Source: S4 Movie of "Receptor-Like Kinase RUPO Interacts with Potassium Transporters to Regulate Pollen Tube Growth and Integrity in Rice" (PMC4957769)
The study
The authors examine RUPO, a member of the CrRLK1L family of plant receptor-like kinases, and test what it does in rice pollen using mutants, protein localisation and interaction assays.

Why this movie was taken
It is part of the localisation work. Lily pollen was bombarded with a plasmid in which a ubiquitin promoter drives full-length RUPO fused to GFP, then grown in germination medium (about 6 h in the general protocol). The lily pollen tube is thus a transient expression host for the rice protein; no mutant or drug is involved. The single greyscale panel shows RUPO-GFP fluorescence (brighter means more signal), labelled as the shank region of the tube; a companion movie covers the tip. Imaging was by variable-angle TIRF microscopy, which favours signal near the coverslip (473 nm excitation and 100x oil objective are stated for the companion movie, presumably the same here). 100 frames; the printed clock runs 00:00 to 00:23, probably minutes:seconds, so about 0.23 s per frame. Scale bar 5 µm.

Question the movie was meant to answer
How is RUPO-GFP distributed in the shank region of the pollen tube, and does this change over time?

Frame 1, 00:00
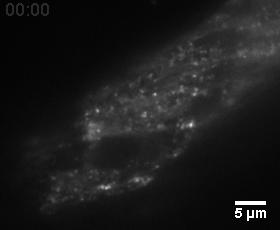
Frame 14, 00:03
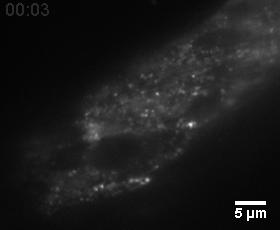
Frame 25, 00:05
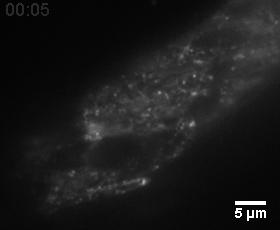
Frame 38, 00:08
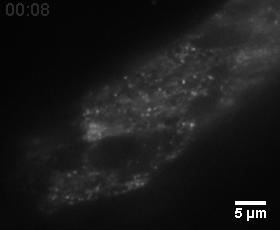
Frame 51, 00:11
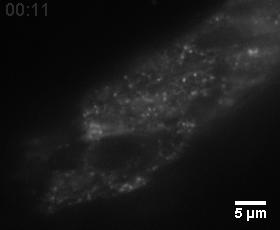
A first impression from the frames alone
A fixed hotspot dims and brightens again at nearly the same place about 15 s later. Seen: the brightest spot at this site (00:00 to 00:03) dims and breaks up by about 00:11, then a bright spot reappears at 00:18 to 00:19 in almost exactly the original position before dimming again by 00:20. The notes follow the dimming and the ring but not this return. Inference: the cortex may keep a positional mark here (docking site, ER-membrane contact, actin end or Golgi stop point) that is repeatedly loaded and emptied. A single structure moving up and down in the shallow illumination would look similar.

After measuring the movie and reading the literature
A lasting bright spot flickers while it fades
One bright spot of a tagged rice receptor stays within a fraction of a micrometre of one place in a lily pollen tube for 23 seconds, fading overall and twice partly brightening, without clearly vanishing in between.

What cannot be tested comes first. The movie has one colour, one illumination angle and 23 seconds, so neither the identity of the spot nor the cause of its flicker can be established. The counts below describe one spot in one tube.

The reader saw a bright spot on the flank of a lily pollen tube dim, break up and come back at the same place, and wondered about a cortical mark that is loaded and emptied. The spot does not clearly go out. A peak lies within 2 pixels in 100 of 100 frames, within 1 pixel in 94, and keeps 35% of its own maximum in 83; it is among the most persistent of 218 sites by each criterion. The apparent break-up is the spot dimming until neighbours about 7 pixels away look comparable.

The brightness changes are real. Contrast falls from 65 to 23, rises to 34, dips to 28, rises to 40 at frames 80-86, and ends near 18; aperture flux follows the same course. Drift is at most 0.1 pixel. Contrast elsewhere rises only 4% during the second rise, against 44% here, and neighbours do not follow. The rebound centre is about 0.6 pixel, or 0.1 micrometre, from the start: the same place within the spot's width but measurably offset.

How unusual is it? The fall-and-rise fraction equals the median of all sites, but weak sites inflate that. Among similarly bright sites 4 of 16 exceed it; among the most persistent, only 1 of 7. It is therefore on the large side without being unique. Foci in the tip movie fluctuate similarly, though lasting ones are rare there, 1 of 144.

My reading is one long-lived structure with fluctuating signal. Two causes remain. Vertical movement in shallow illumination gains support because, after frame 28, the spot is wider when dimmer (rho about -0.6), although this is absent over the whole movie and neighbours confound the width. A change in the amount of protein or number of units is equally possible; evidence for a departing second unit is weak, since one component explains 79% of the pixel variance. Arrival of other foci is less likely but not excluded.

Published VA-TIRFM of plant receptor-GFP spots describes blinking and links intensity fluctuation to compartment movement. Stationary exocyst foci and Golgi pausing are known in Arabidopsis, but nothing here identifies either. The source paper reports dynamic RUPO-GFP foci in membrane and vesicles without describing this behaviour. Left as new is one ordinary instance; the positional-mark idea is unsupported, not disproved.

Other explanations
Depth change of that one structure is counted within the best reading. For it: after frame 28 dimmer means wider (rho -0.57, p 0.013, and -0.61, p 0.007, in two fit windows). My first report said there was no widening; that was wrong. Against it: no such relation over all frames (rho -0.06, -0.03), widths are confounded by neighbours, and p values ignore autocorrelation. PMC3219692 shows that spot behaviour depends on illumination depth.
Replacement or overlap by other foci arriving at the site (about 15%). For: neighbours at 7-8 px, 0.6 px offset at rebound. Against: no arriving track in two kymographs; other directions were not sampled.
General focus, lamp or bleaching change as sole cause (about 5%). For: everything declines, and contrast elsewhere rises 4% at frames 80-86 (3.46 to 3.60). Against: the hotspot rises 44%; mean contrast of other sites falls (4.81 to 4.43); neighbours detrended r -0.36 to +0.32.
Positional mark repeatedly loaded and emptied (about 5%). For: location kept. Against: not shown to empty; one site, two partial rises, no marker.

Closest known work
Nearest opened: PMC3219692: PHOT1-GFP (a membrane receptor) and CLC-GFP spots in Arabidopsis by VA-TIRFM/VAEM, with blinking and lateral-movement modes depending on illumination depth; it says intensity fluctuation might reflect movement through early endosomes or TGN from the plasma membrane. Same: receptor-GFP spots changing brightness under the same imaging. Differs: plant, protein, no partial rebound of one persistent spot in the passages read. What is left as new is only this instance in RUPO-GFP in lily.
PMC10329380 (opened, passages): plant membrane-protein kymographs; REM1.3 lines horizontal and little changed. No rebound seen in those passages.
PMC10656550 (opened, passages): cites Golgi pausing and stationary exocyst foci in Arabidopsis; same idea as a docking site, with markers and different cargo.
PMC7322076 (abstract only): capture and release of ER exit sites by Golgi.
PMC4957769 (source, opened).

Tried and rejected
Drift and saturation: rejected. Whole-field change as sole cause: unlikely. Clean disappearance and return: not found, though 6 frames fail at 1 px and 17 at the 35% criterion. 'Rebound typical of all sites': withdrawn as too easy a comparison, replaced by matched sets. 'No widening in the trough': withdrawn. Two-unit departure: tested, weak. Site (179,137) falls near zero and recovers more (0.88), but other foci may have entered. First crop too low, replaced. A check returned nothing, redone as 14 and 15. A free fit failed near frame 97; averaged or bounded fits were used instead.

